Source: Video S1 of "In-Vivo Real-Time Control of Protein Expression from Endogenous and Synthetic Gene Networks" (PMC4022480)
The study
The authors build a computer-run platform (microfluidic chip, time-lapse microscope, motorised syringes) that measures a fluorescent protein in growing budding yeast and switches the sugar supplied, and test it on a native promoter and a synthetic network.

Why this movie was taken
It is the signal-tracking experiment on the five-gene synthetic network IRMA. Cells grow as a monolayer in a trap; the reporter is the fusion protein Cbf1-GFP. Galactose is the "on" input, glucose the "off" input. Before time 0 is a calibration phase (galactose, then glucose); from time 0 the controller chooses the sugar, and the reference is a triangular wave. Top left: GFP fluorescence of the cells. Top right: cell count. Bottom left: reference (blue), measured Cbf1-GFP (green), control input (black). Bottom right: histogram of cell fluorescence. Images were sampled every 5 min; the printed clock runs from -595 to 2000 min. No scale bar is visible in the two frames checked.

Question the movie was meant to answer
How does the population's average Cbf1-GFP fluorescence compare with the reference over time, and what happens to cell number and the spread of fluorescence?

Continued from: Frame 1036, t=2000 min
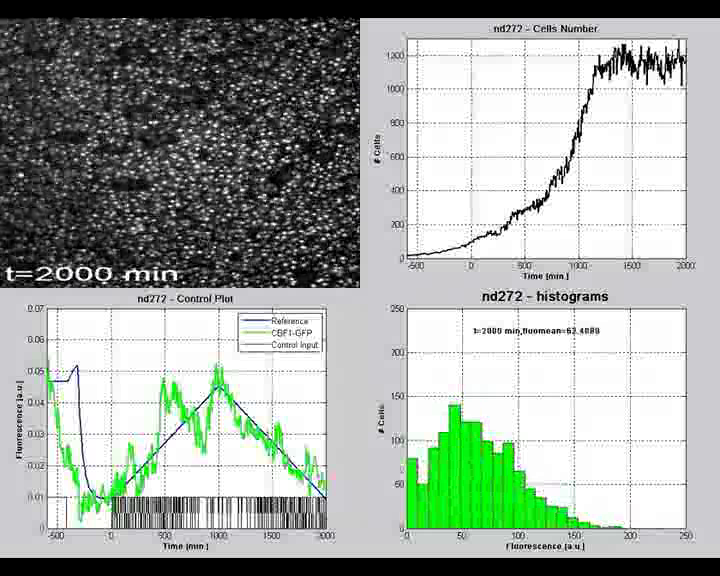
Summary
IRMA is a loop of regulators: Swi5 drives Cbf1-GFP from HO, Cbf1 drives Gal4, and Gal4 drives Swi5. In published work, galactose turns it on by relieving Gal80, and glucose shuts off Swi5 production; models give the HO step a 100-min delay (PMC2784219). Existing reporter is then lost by dilution and degradation, so output lags behind the sugar. Plotted Cbf1-GFP falls during calibration from about 0.05 to a minimum near 0.002 at -285 min, then stays low until time 0. Under control it makes a brief rise near 175 min, overshoots to about 0.048 around 480–600 min, drops to 0.024 near 860 min and overshoots again to 0.052 near 970–1020 min. It then broadly follows the reference down, ending near 0.013. Slow HO response plus positive feedback probably explains these swings. Segmented cells increase from about 15 to 1,130 by 1185 min, first in separate colonies and later in one sheet that fills the field. The count then plateaus because growth exports cells.

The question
The movie answers this partly. The average follows the triangle in outline, but loosely on the ascent: it lags near 230–430 min, overshoots near 480–650 and 970–1020 min, and undershoots near 860 min. The descent is closer, with departures near 1560 and after 1800 min. The mean absolute error is about 0.006 on the ascent and 0.003 on the descent. Cell number rises to about 1,130 by 1185 min, then fluctuates at about 1,050–1,280. The distribution stays single-humped but widens relative to its mean: its coefficient of variation grows from about 0.35 at 300–500 min to 0.45 at 1000 min and nearly 0.6 after 1600 min, partly through very dim objects. The 1185 and 2000 min frames show this best. The histogram mean changes less than the plotted output and can scatter by 10 units between samples, so short spikes are not biology. There are no replicates or uncontrolled population for comparison.

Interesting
1. Cbf1-GFP falls before the input step near -420 min. Both readouts show a loss, but the plotted one is earlier and steeper, and the final drop at -300 min occurs within 5 min and is probably optical. Dilution without new synthesis could explain much of the rest; loading stress, Ash1 or Gal80 feedback, or photobleaching could contribute. In the paper's second IRMA movie, output changes little during its initial on phase, so the fall is not general. I am confident of a loss, not of its size or cause. Hold cells in galactose throughout, vary light exposure, and include a constitutive fluorescent protein.

2. A very dim group persists beside a bright tail, reaching about 80 cells in the lowest bin at 2000 min. From about 1075 min, cells on the side towards which the sheet advanced are also about 30% dimmer than those in its body. In wild-type yeast, Ash1 is more abundant in daughters and represses HO (PMC7641740), so mother–daughter asymmetry might contribute. Small buds, segmentation errors, uneven focus or uneven sugar supply are equally plausible; confidence is low. Track lineages, with and without Ash1, and map signal against position using a constitutive protein.

3. The sheet keeps expanding after the count plateaus: cells move apart in opposite directions at a rate equal to one doubling every 3–3.5 h until the end. This shows continuing division and hence dilution, with good confidence, so a slow decline in Cbf1-GFP means that synthesis is nearly balancing growth. Measure bud emergence and cell outflow to confirm the rate.

